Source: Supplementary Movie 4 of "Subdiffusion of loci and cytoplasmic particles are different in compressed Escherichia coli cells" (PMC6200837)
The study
The authors squeeze E. coli cells under a pressurised PDMS valve in a microfluidic chip and track fluorescently tagged chromosomal loci or cytoplasmic particles within about 2 min of applying the pressure, comparing their motion with that in uncompressed cells held in slits.

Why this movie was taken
It is a control for the condition of the cells after the tracking experiment. The cells are the Ori2 strain (MG1655 background, a locus near the replication origin tagged with parB-GFP) in M9 medium with glucose and casamino acids. They were first imaged for 100 s under 20 psi (Supplementary Movie 3). The pressure was then lowered to about 5 psi, which still lightly traps the cells but restores their contact with the medium, and the same spot was filmed. Single bright-field panel, so the GFP label is not shown. The movie lasts about 5 hours; frame interval and scale are not given, and no clock or scale bar is visible in the first and last frames.

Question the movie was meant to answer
What state are the cells in after 20 psi compression, and what do they do over the following hours at reduced pressure?

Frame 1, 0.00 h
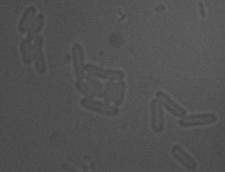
These E. coli are rods held in shape by a stiff peptidoglycan wall stretched by turgor pressure. In rich glucose medium the wall is lengthened by insertion along the sides while width stays nearly fixed, and a septum normally forms at midcell once the replicated chromosomes, including the tagged origin region, have separated. Squeezing under the valve strains this envelope, and at 20 psi it probably also cuts the cells off from fresh medium. Lowering the pressure to about 5 psi therefore asks whether the wall, membrane and metabolism are intact enough to resume growth, or whether the tracked cells were already dying.

At the start, the population has come through compression as whole cells. The separate rods have continuous outlines and rounded poles, with no obvious bursting or emptied ghosts among them. In the central and left-hand groups, some cells look broader and fainter with poorly defined borders; they may still be flattened or deformed, though crowding and the low contrast of bright field could also blur their edges. The groups are probably siblings from earlier divisions. Intact shape does not prove viability: a dead cell can keep its wall, so elongation and division will be the real test.

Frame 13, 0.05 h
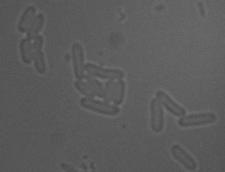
The E. coli do not visibly change over these roughly three minutes: the same rods lie in the same places with the same lengths, and none bursts, fades to a ghost or gains a clear constriction. The swings in overall brightness affect cells and medium together, so they are illumination or exposure, not loss of cell contents.

This rules out only a fast, widespread collapse of the envelope after the pressure drop. It does not show arrest: even at a doubling time of about an hour, a cell would lengthen by only a few percent here, too little to resolve. The broad cells in the two crowded groups also keep their shape. Elastic recoil of a strained wall should take seconds, so it was either over before filming or these cells hold a lasting deformation, which probably only new wall synthesis could correct. Their steady positions fit the light trapping at 5 psi.

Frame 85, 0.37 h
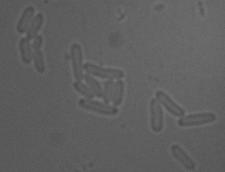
The crowded E. coli regain separate outlines without measurably narrowing. Each broad "cell" in the two groups resolves into two rods side by side: the left-hand group first, then the left part of the central cluster, and its right part last, by 0.37 h. The new boundaries run along the long axis, whereas septa form across it, so this is existing neighbours becoming distinct, not division. It argues against my earlier reading of lastingly deformed single cells.

The upper pair in the left-hand group keeps its overall breadth and the free rods keep their width, so flattened bodies relaxing to a rounder cross-section is not seen. A focus shift is the likelier cause, perhaps with medium re-entering between pressed envelopes as the roof eases. In other work, E. coli regained their shape at once after less than a minute of squeezing (PMC4471898), so elastic recoil was probably over before filming.

The isolated rods have not measurably lengthened or constricted in about 19 minutes, when a one-hour doubling time would add roughly a quarter. They remain whole but are lagging or arrested; bright field cannot say which.

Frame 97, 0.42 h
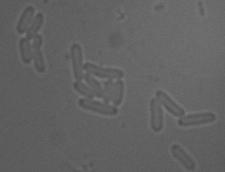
The E. coli show no resolvable growth or division over these three minutes. The isolated rods keep their lengths and positions, none lyses, and the slight waist in one rod of the left-hand group was already present and does not clearly deepen. This extends the lag to about 25 minutes, but such a short interval adds little evidence against slow growth.

The long boundary between the two right-hand cells of the central cluster, clear at 0.37 h, fades and partly returns, then is faint again. Living walls would not plausibly separate and fuse this way, so this is probably focus or low contrast where two envelopes press together. It supports the view that the paired outlines are neighbouring rods whose borders come and go optically. The cells are probably still tightly packed and lightly held by the roof, with intact outlines but unproven viability.

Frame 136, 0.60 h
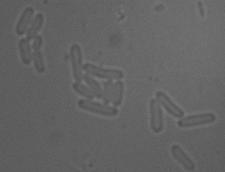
At least one E. coli has begun to elongate. The upper left rod of the left-hand group, which held its length for about the first 20 minutes, gains roughly 5% over these 11 minutes as its lower pole moves outward. The lower-edge rod of the central cluster and the free horizontal rod change by about 1%, close to the measurement limit. A one-hour doubling time would have added about 13%, so growth is slow and uneven across the field.

A rod that lengthens at constant width is enlarging its envelope, which needs energy and biosynthesis; this cell therefore survived 20 psi and is probably leaving a lag. The rods that have not lengthened could still be in lag, damaged or dead inside an intact wall.

In the left-hand group, the waist in the lower right rod looks somewhat clearer by the end. It could be a stalled or slowly closing septum, or two siblings already divided and pressed end to end. Its contrast varies and no gap opens, so I would not count it as a new division.

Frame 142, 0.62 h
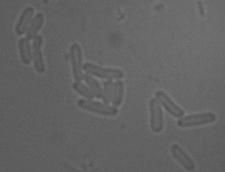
The E. coli show no visible growth, division or lysis over this minute or so; every rod keeps its place, length and continuous outline. Even a healthy cell doubling hourly would lengthen by only 1-2% here, so the interval neither supports nor weakens the slow elongation I read in the left-hand group.

The lower right rod of the left-hand group does bear on my last note: its waist, which I described as somewhat clearer, is now shallower, and the rod looks nearly continuous. A septum closes by building wall inward and would not be expected to reopen within a minute, so that apparent deepening was probably a focus effect and is not evidence of active constriction. A stalled septum or two siblings pressed end to end remain possible. In the central cluster, the boundary between the two right-hand cells is faintly visible again, which supports two tightly pressed neighbours whose border comes and goes with focus.

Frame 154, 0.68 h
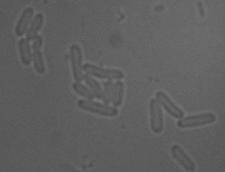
The E. coli show no resolvable growth, division or lysis over these 3-4 minutes, when hourly doubling would add only about 4% in length. Set against the start of the movie, however, the upper left rod of the left-hand group is now about 7% longer and the lower-edge rod of the central cluster about 3-4%, while the free horizontal rod has gained 2-3% at most. Some cells are therefore probably inserting wall, several-fold more slowly than expected, and every rod keeps its continuous outline.

The lower right rod of the left-hand group shows its waist again, about a third of the way from its upper pole. Its repeated fading and return supports a fixed feature seen at varying focus, not a septum closing. In wild-type E. coli, the Min system and nucleoid occlusion normally place division near midcell, so this off-centre waist is more probably a kink, a dent or two unequal cells end to end, although a misplaced, stalled septum remains possible.

The border between the two right-hand cells of the central cluster is also distinct again, as expected for tightly pressed neighbours.

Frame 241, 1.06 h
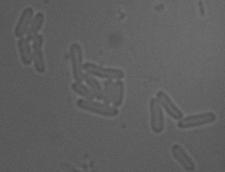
Several E. coli are elongating slowly. Over these 23 minutes the rod along the lower edge of the central cluster lengthens by about 4% and the upper left rod of the left-hand group by about 5%. Both do so gradually while focus stays steady, as expected if new wall is being inserted along their sides. The free horizontal rod and the lower left rod of the left-hand group gain 1% or less, which makes a general focus effect unlikely. Hourly doubling would have added about 30%, so growth is several-fold slower even in the cells that show it.

These elongating cells kept enough membrane potential and precursor supply to build envelope, so widespread death is now unlikely. The rest could be in a longer lag, damaged or dead. No cell divides or lyses, and the off-centre waist in the left-hand group still varies without progressing.

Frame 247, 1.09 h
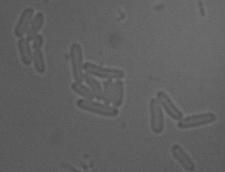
The E. coli do not visibly grow, divide or lyse over these roughly two minutes. The rod along the lower edge of the central cluster, one of those elongating slowly, keeps its length and both pole positions. This neither supports nor weakens that reading: at its recent rate it would lengthen by well under 1% here, and even hourly doubling would add only about 2%.

The lower right rod of the left-hand group shows its off-centre waist more distinctly, but no gap opens between the two parts, and the contrast has come and gone at this same site before. It still fits a fixed kink or two siblings end to end better than a closing septum. The border between the two right-hand cells of the central cluster is faint again, as before. Envelopes remain continuous throughout, in the growing rods and in those that have not lengthened.

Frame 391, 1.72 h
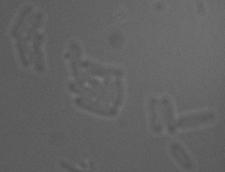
The left-hand group of E. coli keeps elongating while one rod on the right swings in beside its neighbour. Up to about 1.5 h, while focus is good, the lower left rod of that group gains roughly 9% and the upper left about 6%; the lower-edge rod of the central cluster gains about 2%. Growth is thus spreading to cells that had lagged, still far below hourly doubling.

In the right-hand pair, the slanted rod pivots near its upper pole, so an open V closes to almost parallel. It had been turning slowly over the first hour; most of the turn comes between about 1.15 and 1.45 h, then it slows, and the rod's length stays the same. Siblings in growing colonies often align as they elongate, but that push is missing here. Surface adhesion between the two envelopes or a small shift of the PDMS roof probably drove it, so this movement does not show viability.

After about 1.5 h all the cells blur together, so this is focus drift, and their faded interiors cannot be read as lysis. No division is visible.

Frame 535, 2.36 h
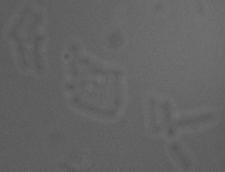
The E. coli of the central cluster probably go on spreading slowly, although defocus hides their borders. Two of its outward-facing poles can still be followed as dark spots: over these 38 minutes the left pole of the lower-edge rod and that of the upper right rod each advance outward, the first by about 4% of its rod's length after allowing for the small drift of a particle on the nearby surface. Slow elongation of packed cells would do this; sliding under the roof could contribute.

The horizontal rod and the pair beside it show no clear displacement, and that pair stays nearly parallel, so its earlier turn has finished. Defocus deepens throughout and widens every cell's halo together, so the larger outlines alone are not growth and the fainter interiors are not leakage.

The groups have not gained anything like the roughly fivefold biomass expected from hourly doubling since filming began, so normal growth is excluded. No division can be scored, and lysis of single cells could now be missed.

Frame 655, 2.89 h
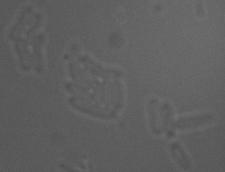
The E. coli of both groups are still growing slowly. As focus starts to return at the end of the interval, the left-hand group is about a sixth broader than when last seen clearly near 1.5 h, with one lobe projecting outward where its upper left rod has lengthened. Through the blur, the left pole of the central cluster's lower-edge rod advances by a further 6% or so of the rod's length, while a particle on the nearby surface stays put. Elongation of the grouped cells, pushing one another apart, explains this better than focus, because pole positions shift less with blur than halos do.

The rods that could have lysed unseen are still there with continuous borders, and none is an obvious emptied ghost. The horizontal rod and the turned rod of the pair show no clear lengthening.

Hourly doubling would have added over 40% in length in these 32 minutes, so growth remains several-fold slower. Cells sharing one roof and medium therefore differ: grouped cells build envelope while some right-hand rods do not.

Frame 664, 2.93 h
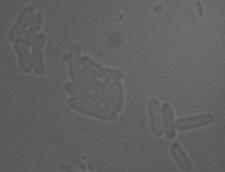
The grouped E. coli can now be seen to have lengthened, although nothing grows or divides visibly within these two to three minutes, when hourly doubling would add only about 3%. Nearly all the change is focus, which sharpens within the first half-minute or so. In the left-hand group, the upper left rod is clearly longer than in the first hour, and a notch near its middle marks off a lower half that leans outward: probably a division site or two daughters meeting at an angle.

The horizontal rod, its two near-parallel neighbours and the rod below them all have continuous borders and rounded poles, and none shows a clear midcell constriction. The slanted rod and the one below it have not lengthened, so they remain arrested or very slow.

The central cluster remains a compact sheet, with distinct rods at its edge but poorly resolved borders inside. The small bright points there are probably gaps where cells meet. The indistinct interior fits tight packing and low contrast, not fused or emptied cells.

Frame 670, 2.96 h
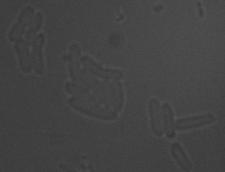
The E. coli show no resolvable growth, division or lysis over these roughly two minutes, when even hourly doubling would add only about 2% in length. The horizontal rod, the adjacent pair and the rod below them keep their positions and continuous outlines. The dimming affects cells and medium together, so it is not loss of cell contents.

The lower pole of the pair's right-hand rod becomes a compact dark spot, set off from the rest of the cell. That end was already darker before, and contrast changes in all the cells at once, so it is probably a slightly tilted pole or a small particle beside it coming into a different focus. Condensed or retracted cytoplasm at the pole is possible, but a septum or minicell would not form this fast.

Inside the central cluster, the bright points weaken while faint oblique borders appear at its left side. This fits individual rods still packed side by side, though the points are too focus-dependent to be firm evidence of gaps.

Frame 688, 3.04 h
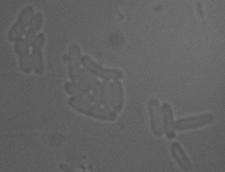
The E. coli remain structurally whole, and over these roughly five minutes no rod measurably lengthens or lyses. Hourly doubling would add only about 6%, and the slow growth of the grouped cells well under 2%, so none is expected to be resolved. The overall brightening affects cells and medium together, so it says nothing about cell contents.

The dark lower pole of the pair's right-hand rod stays in place but now grades into the rest of the cell, without a widening gap. That weakens retracted cytoplasm and favours a tilted pole or an attached particle whose contrast varies with focus.

In the central cluster, the bright points return at about the same sites, several where neighbouring rods appear to meet, and similar ones lie between cells in the left-hand group. This strengthens the case for gaps between rounded cells, which I had called too focus-dependent to trust. Such gaps should move apart as the rods beside them elongate, but five minutes is too short to test that.

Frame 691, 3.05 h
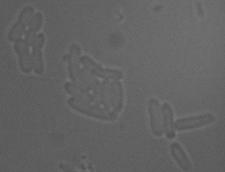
The E. coli do not visibly grow, divide or lyse over this minute or less, and even hourly doubling would add only about 1% in length. Every rod keeps its place and continuous outline, so this says nothing about the slow growth of the groups.

Between cells of the central cluster, most bright points stay at the same sites, but the middle of the three beneath its upper right rod nearly disappears, and the long border between the two right-hand cells fades again. Walls and gaps would not plausibly rearrange so quickly without the cells moving, so this is probably focus or low contrast. Gaps between rods remain the likely reading for the persistent points, less surely for that one. The dark lower pole of the right-hand rod in the pair is compact again without a widening gap, which still favours a tilted pole or attached particle over retracting cytoplasm.

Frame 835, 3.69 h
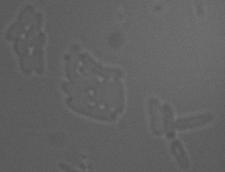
The grouped E. coli keep growing slowly. Over these 38 minutes the left-hand group lengthens by about 5%, and bright points between its rods move about 8% farther apart; in the central cluster, the two points at the ends of an upright rod separate by roughly 5%. These points mark gaps where cells meet, and the distance between two gaps does not change with blur as outlines do, so this is lengthening of the rods between them. Hourly doubling would have added over half a cell length.

In the left-hand group, the notch in the long upper left rod deepens, leaving two rods at an angle, and a second notch appears along the outer side of the lower left rod. Both are probably divisions, though exact septation times cannot be read.

The horizontal rod keeps its length. The rod below the pair shifts slightly toward it and becomes more upright without lengthening, probably through passive movement under the loose roof. The pair's dark pole looks more detached from its rod, which could mean an attached particle, though blur could exaggerate the separation. No lysis is apparent.

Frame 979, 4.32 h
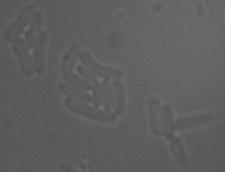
The grouped E. coli go on lengthening and rearranging. Over these 38 minutes the lower-edge rod of the central cluster gains about 4%, the gap points at the ends of an upright rod separate by another 5% or so, and those in the left-hand group by about 7%; hourly doubling would have added more than half.

The cluster's left edge moves outward while a nearby surface particle stays still, and the upper left rod starts to tilt, with a kink near its lower end where it may be dividing. Beside it, the bright spots join around a compact dark end, probably the pole of a short slanted rod pushed between its neighbours. Elongation inside a packed sheet would push cells this way, though roof movement could help. The border between the right-hand cells also returns, again fitting separate packed rods.

The horizontal rod keeps its length, and the rod below the pair continues toward it, reaching the dark pole by about 4.0 h without lengthening, so this is probably passive drift. The dark spot now merges with that rod's end; the separation in my last note is therefore weak evidence for an attached particle.

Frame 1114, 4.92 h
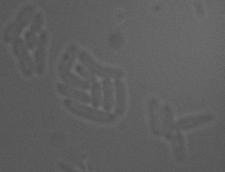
Growth of the E. coli slows in these last 36 minutes. The lower-edge rod of the central cluster gains only 1-2%, and the gap points at the ends of the upright rod and within the left-hand group no longer move apart. Nutrient supply under the roof or crowding could be limiting the cells, but neither is shown.

Three upright rods side by side and the slanted rods to their left gradually gain distinct borders, mostly from about 4.5 h. They outnumber the cells first seen there, so some are daughters of divisions that took place earlier in the unresolved sheet; the clearing itself is probably focus. The upper left rod tilts further outward and now appears separate from a slanted rod below it, probably its other half.

The horizontal rod keeps its length. The rod below the pair swings upright, without lengthening, and its upper end moves beside the horizontal rod, probably passively. The dark spot stays with the pair, so its merging with that rod's end in my last note was only overlap. No cell is seen to lyse.

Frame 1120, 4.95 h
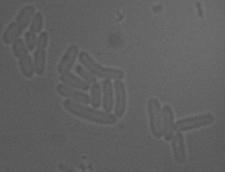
Sharper focus shows that the grouped E. coli have multiplied, although none visibly grows or divides in these two minutes themselves. The left-hand group now holds eight separate rods with rounded poles where four outlines stood in the first hour: its two left-hand rods and its upper right rod have each given two, and the off-centre waist in the lower right rod now looks like two unequal rods meeting end to end. That waist was there within the first half hour, so this last pair is not clearly a new division.

In the central cluster, at least nine rods replace about seven. The tilted upper left rod ends in its own rounded pole, shorter than the rod it came from, and there are three upright rods where there were two. The pole of a short slanted rod fills the space beside the upper left rod.

The pair's dark spot merges into its rod's rounded lower pole, favouring a tilted pole over an attached particle. There is no obvious emptied ghost; the horizontal rod, the turned rod and the rod below them are whole but have not clearly grown or divided.

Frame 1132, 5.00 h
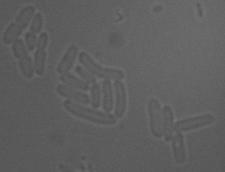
The E. coli end the movie alive in both groups, having roughly doubled their number in the left-hand one. Nothing grows measurably over these three minutes, when hourly doubling would add only about 3-4%. The borders between the slanted rods on the left of the central cluster soften again while those of the upright rods stay readable, so this is focus within a packed sheet, not cells fusing.

The cluster's upper right rod is bent near its middle, where a faint border crosses it. It could be one bent cell or two daughters meeting end to end; the bend was already clear at 2.9 h, so it did not arise here.

Five hours with medium access would have allowed about five doublings at an hourly rate, yet the best-growing cells have managed about one, and the horizontal rod, the turned rod and the rod below them almost none. The wall and biosynthesis therefore survived 20 psi in many cells but not demonstrably in all. Whether the non-growing rods are dormant or dead would need a membrane-potential or permeability dye, or regrowth after full release.

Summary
E. coli grows by inserting wall along its sides and divides by septation, so recovery should appear as longer rods and more of them. After 20 psi, many cells show both, but slowly. No tracked rod clearly lengthens for about the first 20 minutes at reduced pressure. Then the upper left rod of the left-hand group elongates, gaining about 20% by 1.5 h, followed by its lower left neighbour; the lower-edge rod of the central cluster gains about 10%.

The left-hand group goes from four rods at 0.62 h to eight by 4.95 h, although one of these pairs may have been two cells from the start. In the central cluster, the lower-edge rod is roughly 30% longer at 3.05 h than at 0.62 h and 40% longer by 5.00 h, the right-edge rod by nearly half, and about seven resolved cells become at least nine. Elongation slows after about 4.3 h. Division times are uncertain because focus was poor from about 1.5 to 2.9 h.

The horizontal rod, the pair's right-hand rod and the rod below them barely lengthen, although two of them turn. The pair's left-hand rod gains about a tenth. No lysis is evident.

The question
The movie answers partly. The cells leave 20 psi as whole rods (0.00 h), and many are alive: at about 5 psi the grouped cells elongate and divide. The clearest evidence is 0.62 h against 4.95-5.00 h, with 3.05 h showing intermediate growth; 2.36 h is too blurred to use. The growing lineages would need roughly 5-9 h to double in length, far slower than expected in this medium. Three right-hand rods show no clear growth and could be dormant, damaged or dead. Slow, uneven growth is not peculiar to 20 psi: in the paper's companion movie after 10 psi, with a different strain, the best free rods double in about 4-5 h and at least one never lengthens. That points to the shared light trapping or medium supply as much as to the earlier squeeze, but there is no uncompressed control here, and this movie does not show the cells' state during tracking.

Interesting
1. Cells in one field recover differently: both groups grow while most right-hand rods do not. The preceding 20 psi fluorescence movie shows two bright origin foci in the horizontal rod, which later barely grew, and no visible foci in the central cluster's upper rods, which did grow. Clear foci therefore do not predict recovery, and some tracked loci may come from cells that did not resume growth. The difference is clear, the cause a guess: damage, local medium access or a pre-existing state. Membrane-potential and permeability dyes, plus regrowth after full release, would test viability.

2. Growth is slow although moderate squeezing need not slow it. In another PDMS device, compressed E. coli divided about every 29 minutes, like uncompressed cells, but stopped growing when flattened to 0.5 µm (PMC4471898). Here restricted medium under the roof, tighter flattening or damage could each explain the difference. Mapping roof height and flowing medium while filming would separate them.

3. The left-hand group's daughters are somewhat shorter than the rods that began the movie, yet each dividing lineage gained about 45-90% in total length, so division followed growth. Slow-growing E. coli are known to be smaller (PMC3723540), which could explain the shorter cells; confidence is moderate. FtsZ and origin markers filmed through release would test it.

4. Growth appears to rearrange the central cluster: its left edge moves outward, and the upper left rod tilts and separates from its lower half. Growing neighbours probably push against light trapping, though roof movement could contribute. Confidence is moderate. Tracking poles with fixed beads, with and without a wall-synthesis inhibitor, would separate these.

